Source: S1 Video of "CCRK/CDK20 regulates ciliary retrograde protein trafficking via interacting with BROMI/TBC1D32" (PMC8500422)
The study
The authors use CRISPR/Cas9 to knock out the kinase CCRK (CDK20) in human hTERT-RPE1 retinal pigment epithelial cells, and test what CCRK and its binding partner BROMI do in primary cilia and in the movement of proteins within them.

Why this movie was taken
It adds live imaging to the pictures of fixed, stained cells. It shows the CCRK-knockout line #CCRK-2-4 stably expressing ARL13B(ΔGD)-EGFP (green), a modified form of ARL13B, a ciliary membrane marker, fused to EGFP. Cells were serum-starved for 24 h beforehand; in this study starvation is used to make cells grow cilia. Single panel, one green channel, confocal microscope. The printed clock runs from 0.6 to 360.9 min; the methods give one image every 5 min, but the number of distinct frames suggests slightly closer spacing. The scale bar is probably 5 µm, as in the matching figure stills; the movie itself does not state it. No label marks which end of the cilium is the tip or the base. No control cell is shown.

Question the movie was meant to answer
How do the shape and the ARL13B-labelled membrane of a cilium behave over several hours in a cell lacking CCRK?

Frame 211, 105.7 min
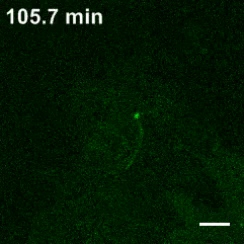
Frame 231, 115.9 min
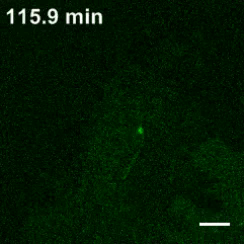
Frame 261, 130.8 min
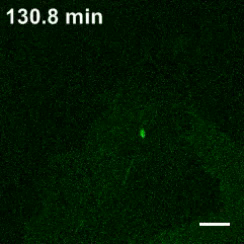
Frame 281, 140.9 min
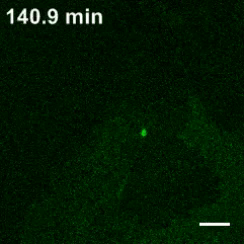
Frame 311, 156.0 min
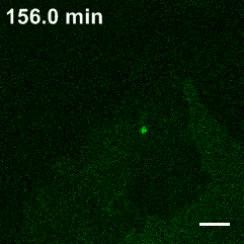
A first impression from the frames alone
The swollen end separates from its shaft and is left behind as a body about 1 µm across while the cell carries the shaft away. Seen: bulb and shaft are aligned and faintly joined at 105.7 min, the gap shows no signal from about 125.9 min, and the shaft's far end is about 14 µm from the bulb at 150.9 min and 16-17 µm at 171.1 min (if the bar is 5 µm). The longest earlier trace was about 10 µm. Known: an axoneme cannot stretch that much, and tip shedding occurs in other cilia when cargo is not retrieved. Inference: the whole pre-existing tip swelling, rather than a small ectosome, was most likely lost from the cilium. The unusual part is that the separation coincides with retreat of the cell margin, which suggests shedding by traction, somewhat like a migrasome left by a moving cell. No cut is seen and a thin tether remains possible.

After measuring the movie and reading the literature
A cilium's swollen tip is left behind
In two filmed cells lacking the kinase CCRK, bright bodies parted from the cilium tip four times and were left behind as the rest of the cilium moved off, as the paper itself reports; in one of the four the cilium was clearly drawn out to nearly twice its length first, but whether pulling caused the break was not tested.

The test this finding needs most, whether pulling causes the break, cannot be run: there is no force measurement, z-stack, axoneme marker or control movie. What can be checked is the separation, and that is real.

A cilium that cannot return cargo from its tip swells there. In S1 the bulb-to-base-end path is about 6 µm for 90 min, then 9-11 µm at 96-111 min while the bulb stays put. Over those frames the join near the bulb is brighter than nearly all decoy paths. It then becomes unreliable: at decoy level at 116 min, visible at 121, at decoy level at 126, 131, 141 and 146, but bright again at 136. So the break lies somewhere between about 111 and 141 min. About 5 µm of shaft moves away, to about 15 µm by 151 min. The bulb keeps its signal to the end of the movie and the cell finally leaves it. Shaft signal, however, falls after the break, so some material is unaccounted for.

The companion movie shows three more separations from one cilium. They repeat the loss of a tip body, 4 of 4 in all, but not clearly the stretch. In the first, the dot-to-end path rises from about 8 to 11 µm, yet the join at 75-80 min is as dim as after parting, so the cilium may already have been cut. The other two part without clear lengthening, and two dots drift by about 4 µm afterwards. Clear drawing-out before the break is therefore 1 of 4.

The first reader linked the break to retreat of the cell margin. The order is wrong: the margin stays about 8-9 µm beyond the bulb until 126 min and retreats later. What moves during lengthening is the far end of the shaft. I could not measure the cell body then, so 'carried by a moving cell' is inferred. The migrasome comparison is not supported.

The paper already presents this cell as vesicle formation from the ciliary tip and prints stills of the long cilium and the separated bulb in Fig 2S. I found no text on lengthening or traction. Tilting of the cilium could mimic stretch; path lengths above the plotted maximum of about 8.7 µm for this line argue against it without excluding it. Mechanical release of ciliary bulbs by flow is published, as is filmed tip excision.

What remains is a modest lead from one event: a held tip may be drawn out before it is lost. Filming more knockout and control cells with an axoneme marker and z-stacks, with migration free and confined, would decide it.

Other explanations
1) Ordinary, probably actin-dependent tip release, the cell then moving off: 35%. For: S2 events 2 and 3 part without clear stretch; tip release is known in RPE1 (review). Against: S1 lengthens for 15-20 min with the join still visible.
2) Cilium tilting flat at 91-111 min, a false lengthening: 20%. For: constant total with lower signal per length fits tilt as well as stretch; no z-stack. Against: path 9.0-11.4 µm (straight 8.1-10.1) exceeds the longest #CCRK-2-4 cilium in Fig 2M, about 8.7 µm of 50, read by eye; about 5 µm remains afterwards.
3) Thin tether or out-of-focus shaft: 12%. For: the 121- and 136-min frames are bright in the gap again, and shaft signal falls after the break. Against: bulb and shaft are visible with the gap at decoy level in 4 frames from 126 to 146 min.
4) Bulb is the base: 3%. Against: in S2 one shaft leaves three dots; FOP-negative dots occur in fixed cells (Fig 2Q).
5) Drift, splicing or bleaching: under 3%. S2 blank frames (285-290 and from 305 min) come after its events.

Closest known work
Nearest: PMC8500422 (source, opened): same movies, same tip shedding, named as such. What is left as new: lengthening before the break in 1 of 4 events, and the suggestion of pulling, untested.
PMC7435257 (opened, passages): fluid shear releases ciliary bulbs; same = mechanical loss of a bulb; differs = flow, other cells, a force actually applied.
PMC6219037 (opened, passages): ARL13B-GFP tip excision filmed in glioma cells, actin suggested; no traction in the passages read.
PMC9438925 (opened, passages): review listing ICK-KO RPE1 (Nakamura 2020), Phua 2017 and fluid force.
PMC3541541 (opened, passages): cilia can adhere to one another, a possible anchor; not shedding.
PMC5674152, PMC11473597 (abstracts only): migrasomes left on retraction fibres; not ciliary. Nakamura 2020 itself was not found in the search, so its movies are unchecked.

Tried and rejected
Went against the reading: (a) margin retreat as trigger: it comes after lengthening. (b) S2 as a clean repeat of stretching: the join at 75-80 min is no brighter than after parting, so my earlier wording was withdrawn; events 2 and 3 do not stretch clearly. (c) Break dated to 126 min: 121 and 136 min are above decoys, 116 is not. (d) Bulb keeps its signal: holds in S1, but S2 dot 1 falls from 2,420 (60 min) to 1,098 (90) and 539 (105), returning to about 2,000 by 250 min, so focus or loss cannot be told apart. (e) Bulb fixed: S2 dot 1 moves about 1.8 µm at 50-90 min and about 4 µm more by 195 min; dot 2 drifts about 4.5 µm.
Failed: S2 nucleus tracking (minimum intensity; segmentation lost in most frames; frames held at 60-75 min show it moving the same way as the shaft, not relied on). Straight-line gap profile replaced by curved paths. Noisy margin redone. Literature searches for migration-driven ciliary shedding found no match.
Cannot be run here: z-stack, axoneme or membrane marker, bleaching, control cells, blocked migration.

